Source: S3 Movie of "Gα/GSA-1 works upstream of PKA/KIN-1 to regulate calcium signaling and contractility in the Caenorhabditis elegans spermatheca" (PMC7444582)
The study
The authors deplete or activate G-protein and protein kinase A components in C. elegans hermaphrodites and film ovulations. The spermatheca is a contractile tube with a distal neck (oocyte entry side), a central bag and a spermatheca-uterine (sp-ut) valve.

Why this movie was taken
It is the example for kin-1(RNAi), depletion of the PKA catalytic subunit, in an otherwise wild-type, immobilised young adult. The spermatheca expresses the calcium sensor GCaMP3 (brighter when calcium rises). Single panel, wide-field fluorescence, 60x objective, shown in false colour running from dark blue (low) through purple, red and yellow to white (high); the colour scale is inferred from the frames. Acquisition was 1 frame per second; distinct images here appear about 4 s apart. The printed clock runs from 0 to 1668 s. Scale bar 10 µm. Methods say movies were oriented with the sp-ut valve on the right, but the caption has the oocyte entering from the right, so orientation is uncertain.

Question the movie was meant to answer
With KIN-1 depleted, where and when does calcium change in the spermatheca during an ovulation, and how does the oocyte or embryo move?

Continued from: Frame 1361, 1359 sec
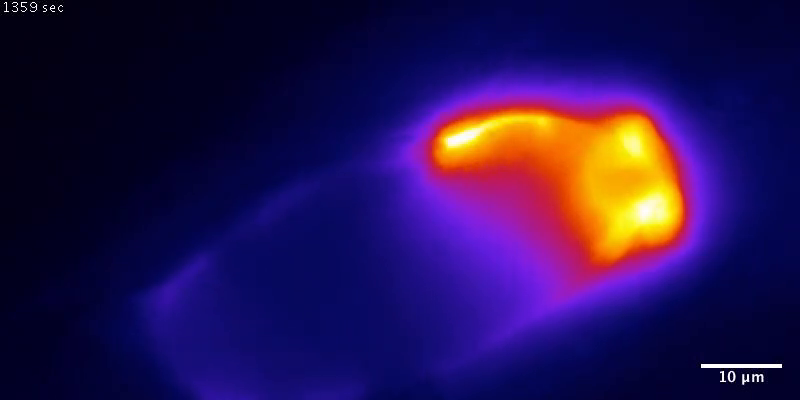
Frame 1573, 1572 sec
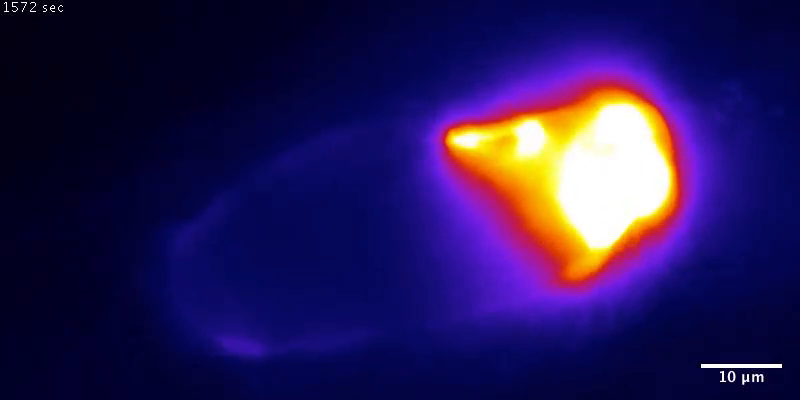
The valve has fired again while the spermatheca holds a large object, but this second calcium activity remains confined to the valve end. The active bag wall peaks around 1395-1431 s. Its mid-bag end then drops below saturation by 1467 s, leaving a smaller focus closer to the valve, so neighbouring bag cells clear calcium at different rates. Valve GCaMP3 fluctuates, forms a brighter rim around a dimmer centre by 1536 s, as expected of a toroidal syncytium, then saturates across by 1572 s. The active wall and part of the opposite wall brighten too, probably through coupling, though glow from the valve contributes.

The distal outline becomes a smooth oval, and a small nub marks its tip at 1431 s. The oocyte, or a returned one, is therefore probably enclosed and rounding up. Distal cells show no pulse like that at 108 s, so how securely they seal it is unclear. With the valve highly active and no exit visible, KIN-1 depletion still leaves calcium release uncoupled from transit.

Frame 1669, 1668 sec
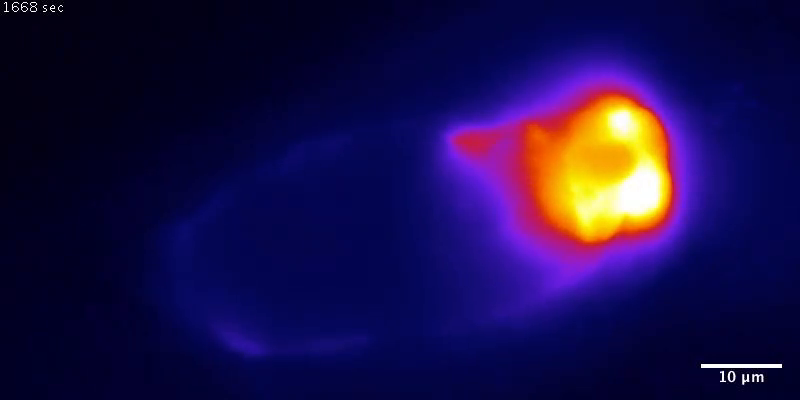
The valve and the valve-side bag are now coming down from their shared calcium pulse, and the bag recovers further. GCaMP3 along the active bag wall falls steeply to about 1620 s, then more slowly, and the valve-adjacent part of the opposite wall fades by 1605 s. The valve drops out of saturation by 1620 s, then plateaus while one uterine-side focus brightens again, so release probably continues there against clearance. A dimmer centre reappears from 1587 s, again fitting a toroidal syncytium.

This fall takes under a minute, so the earlier, many-minute saturation was probably sustained release rather than the valve's inability to clear calcium.

The bag wall's tip does not re-extend as calcium falls, and the distal oval stays smooth and dim around the enclosed object. The movie ends with no exit seen: KIN-1-depleted cells can raise and lower calcium, but the distal end, bag and valve have not combined this into transit.

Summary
The spermatheca receives an oocyte distally, holds it in the bag and normally expels the embryo through the sp-ut valve, using calcium-triggered actomyosin contraction. Here an apparently empty spermatheca (0 s) stretched around an oocyte by 75 s. The valve then fired, saturating GCaMP3 by about 81 s and staying saturated until about 1260 s. Distal cells fired from 108 s and constricted around the oocyte's trailing end to 213 s, their calcium peaking near 198 s. The mid-bag flickered weakly at 132-141 s and pulsed on both walls at about 150-171 s. Between 219 and 240 s activity passed to the valve-side bag as distal calcium fell. The distal end reopened by 252 s and the spermatheca shortened toward its valve (261-315 s), probably slipping off the oocyte. It then resembled an emptied wild-type spermatheca, although a fragment may have remained.

A second bag pulse (about 327-612 s) produced no transit. The distal tissue parted again by 1248 s and took in an oocyte-sized object. The bag then fired a third time, peaking around 1395-1431 s, and the valve resaturated by 1572 s. Both declined by 1668 s with the object probably enclosed.

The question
Partly. The movie shows where and when calcium changes: first the valve (from 75 s), then distal cells (108-231 s), with a brief mid-bag pulse (150-171 s), then the valve-side bag (from about 219 s, again at 327-519 s and 1323-1431 s), with valve refiring by 1572 s. KIN-1 depletion thus abolished neither calcium release nor its shut-off, though knockdown may be incomplete.

Oocyte movement is less clear because the oocyte is unlabelled. Entry is well supported at 75 s; return is inferred from 249-273 s, and re-entry of the same or a new oocyte from 1248-1359 s. No exit through the valve appears. In the paper's wild-type movie the valve's entry pulse lasts about 40 s, the distal end stays closed with repeated pulses, and the embryo leaves by about 350 s. The prolonged valve signal, early distal release and lack of transit are therefore the differences to attribute to KIN-1 loss, with one animal of each.

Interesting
1. *Sustained valve signal.* The valve stayed saturated for nearly 20 minutes, against about 40 s for the wild-type entry pulse, and the gsa-1(RNAi) valve is similarly prolonged. The later pulse here left saturation in under a minute, which suggests prolonged release rather than failed clearance, perhaps because PKA normally limits it. Moderate confidence; clipping hides the dynamics. Test with lower exposure, more animals and acute IP3-receptor inhibition.

2. *Distal release while the bag is active.* Distal calcium fell (mainly 222-240 s) before the end reopened (246-252 s), while the valve-side bag was still active. In wild type the distal end holds until the embryo exits. ROCK, thought to control distal neck closure and valve contractility (PMC6473838), is one candidate target. The order is clear, the cause uncertain. Test by labelling oocyte membranes, imaging myosin or Rho activity, and restoring KIN-1 only in distal cells.

3. *Unequal responses to stretch.* At the second filling, distal cells showed no pulse like that at 108 s, the valve rose late and gradually, and one bag wall dominated. Distal stores may be depleted, or stretch coupling weakened; focus could contribute to the asymmetry. Low to moderate confidence. Test with volumetric imaging across successive entries and gap-junction knockdown.

4. *Flicker beyond the valve.* Dim tissue on the uterine side flashes for a few seconds, about every 20-30 s through much of the movie. It may be uterine calcium activity or movement through focus; its cells are not identified. Low confidence. Test with a second marker and a wider field.

